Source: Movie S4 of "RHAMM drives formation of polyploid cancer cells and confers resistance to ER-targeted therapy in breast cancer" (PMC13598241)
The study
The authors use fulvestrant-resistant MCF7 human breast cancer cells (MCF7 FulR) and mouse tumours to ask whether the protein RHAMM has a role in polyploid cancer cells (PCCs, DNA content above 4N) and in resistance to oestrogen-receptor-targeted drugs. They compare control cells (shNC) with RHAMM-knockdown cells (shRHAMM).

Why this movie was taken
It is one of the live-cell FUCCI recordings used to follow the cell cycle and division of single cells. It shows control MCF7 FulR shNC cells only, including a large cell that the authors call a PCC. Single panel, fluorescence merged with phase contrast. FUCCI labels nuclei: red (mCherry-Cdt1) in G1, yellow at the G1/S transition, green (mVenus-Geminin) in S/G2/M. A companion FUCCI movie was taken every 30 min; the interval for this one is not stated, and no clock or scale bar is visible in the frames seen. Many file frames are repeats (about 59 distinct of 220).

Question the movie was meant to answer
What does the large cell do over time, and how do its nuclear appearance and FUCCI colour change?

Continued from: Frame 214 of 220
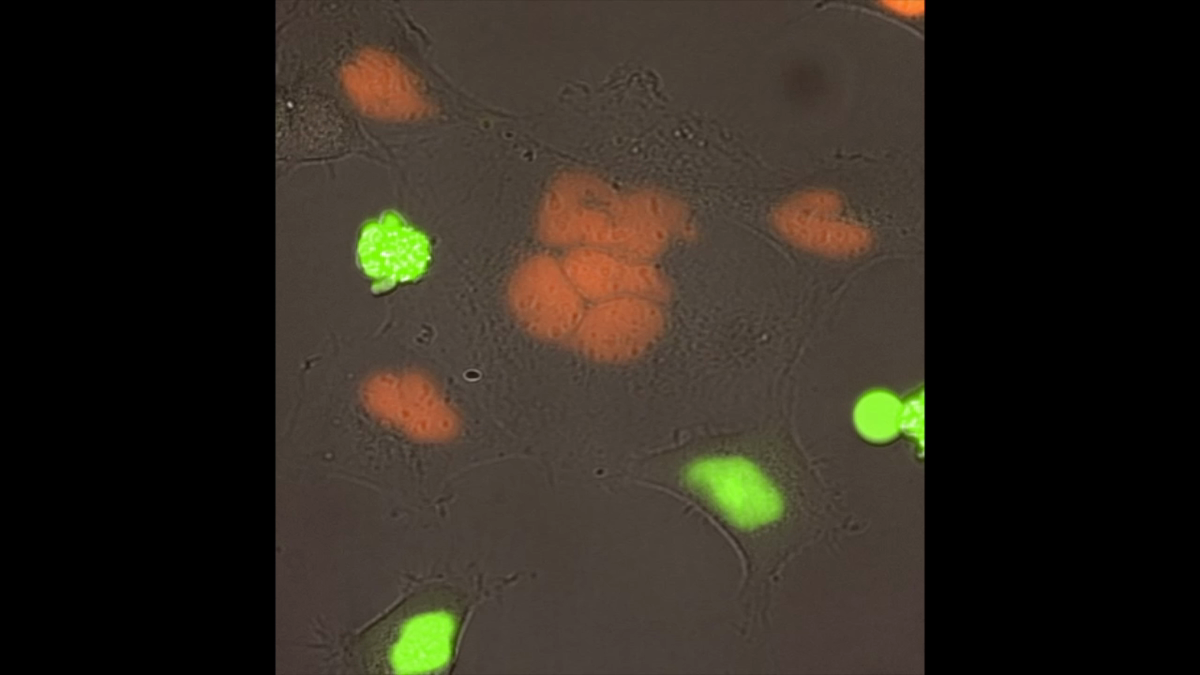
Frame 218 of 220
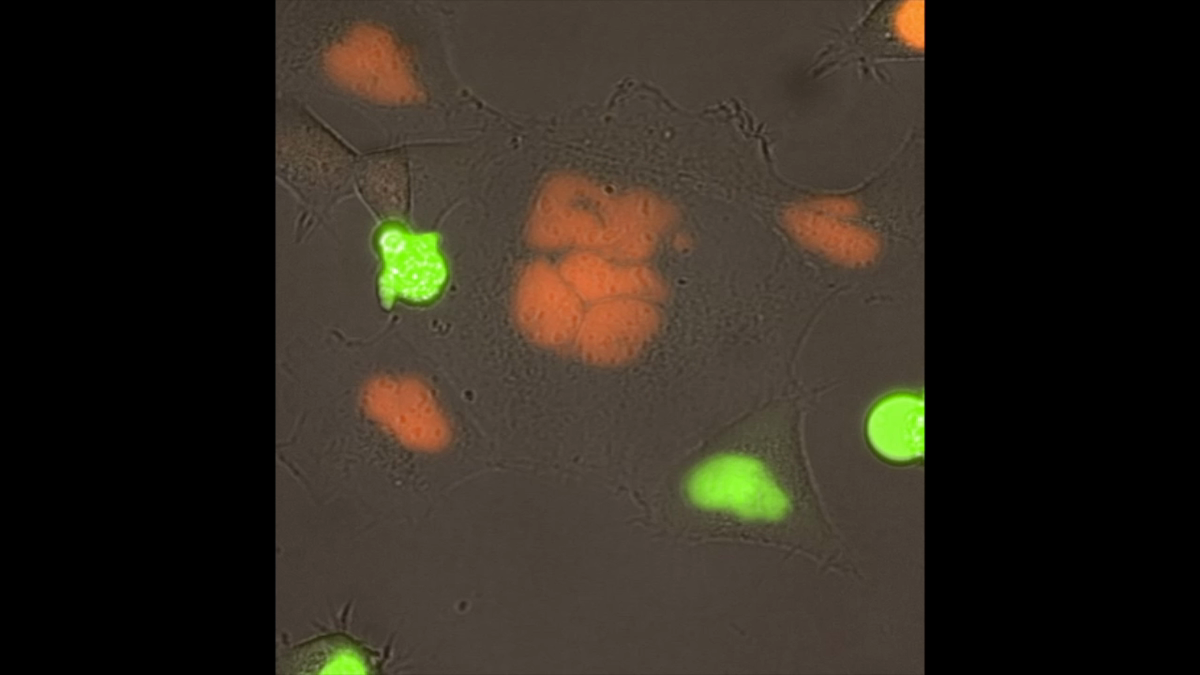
The large cell's daughters end this stretch still in G1, with Cdt1 reporter in every nucleus and no nuclear Geminin. Its level now changes little in most nuclei, after roughly doubling since their borders first became clear. A small Cdt1-positive body sits apart from the largest two-lobed nucleus, where it looked like a nub before. It is probably a micronucleus, which would fit chromosomes left behind in the multipolar mitosis, though a thin link to the nucleus could be missed. The trio keeps its arrangement, and no clear border separates it from the largest nucleus, so these four nuclear groups may share one cytoplasm. Ruffles advance along the upper margin, with a smooth inward arc under tension beside the rightmost daughter.

Death of the opposite neighbour gains support: its blebs enlarge into a rounded vesicle and a tapered protrusion while Geminin stays trapped inside. The second dying cell's smooth sphere swells too. Beside the first, the divided neighbour's progeny form two granular, angular bodies, probably its two daughters; at least one may now carry faint Cdt1, as expected as G1 proceeds.

The third Geminin-positive cell flattens into a broad triangle and stays undivided.

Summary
FUCCI reads the ubiquitin ligases that drive the cell cycle, and one shared cytoplasm kept the large cell's nuclei nearly synchronous. The cell began with four or five nuclear lobes and a probable micronucleus, all rich in Cdt1 reporter (frame 1). By frame 16 Cdt1 had fallen and Geminin was appearing, reporting S-phase entry; the micronucleus lagged by about one image. Geminin then built up through S/G2 until frame 149. The nuclear cluster spread by about a fifth (frames 46–81), then packed to about two-thirds of that footprint (141), without evident fusion.

By frame 153 the cell had rounded and Geminin filled its body, consistent with envelope breakdown. Geminin began to fall while a branched, probably multipolar figure was visible (156–160); by frame 164 it had vanished and several lobes had formed. From frame 168 the daughters re-spread and rebuilt Cdt1, which rose more than twofold between frames 188 and 218 without Geminin.

The interval is not stated. If it was 30 min, as in a companion FUCCI movie played at nearly the same pace, S/G2 lasted about 18 h, rounding 1–2 h, and G1 was followed for about 7 h.

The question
The large cell is cycling: it goes from G1 through S/G2 into mitosis, divides into several daughters at once, and returns to G1. FUCCI changes from Cdt1-dominant (frame 1) to Geminin (16–149), Geminin spread through the rounded cell (153), loss of Geminin (164), then rising Cdt1 in every daughter nucleus (168–218). Its clustered nuclei lose their borders in mitosis and re-form as about seven main nuclei or lobed groups. Three outer daughters have clear borders; the trio and the largest nucleus stay in the centre with no clear border between them, so the likely outcome is four territories.

The movie answers clearly for the FUCCI sequence, but only partly for the division: spindle poles, complete separation and DNA content are not resolved. In heat-stressed MCF-7 and gastric cancer cells, polyploid cells formed by failed cytokinesis or fusion also divide multipolarly more often than bipolarly [PMC6721694]. One control cell cannot show RHAMM's role.

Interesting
1. Multipolar division may both release smaller cells and renew a multinucleated one. Three outer daughters move away, while the trio, probably with the largest nucleus, stays in a broad cytoplasm beside a new probable micronucleus (218), resembling the mother. Five or six lobes at cleavage (164) but about four territories later suggest that some furrows regressed. Confidence is moderate. Membrane, tubulin and centrosome markers, with single-cell sequencing of daughters, would test it.

2. The first micronucleus held Cdt1 longer than the lobes (16), then caught up. Cdt1 stays low through G2, and cells pass through a double-positive G1/S state. Both fit the FUCCI version whose Cdt1 probe is destroyed by SCF-Skp2 rather than by the replication-coupled CUL4 ligase [PMC10958192]. Slow nuclear import of the ligase or its regulators is therefore a likelier guess than late replication. The lag is clear; its cause is not. A nuclear-import reporter, PCNA imaging and lamin B1 staining would separate these.

3. Two nearby cells probably die while Geminin-positive (211–218), yet the large cell's progeny survive for as long as followed. One is the opposite neighbour. The other is probably the elongated neighbour, which became Geminin-positive at about the same time as the large cell and was still undivided at frame 184, after the large cell had finished mitosis. A stalled S/G2 ending in death would fit, but its nucleus was out of view before the dying body appeared. Polyploid cells might tolerate faulty mitosis or drug stress better, but this could be chance, and drug exposure here is not stated. Confidence is low. Caspase reporters and lineage-wide death counts, with and without fulvestrant, would test it.

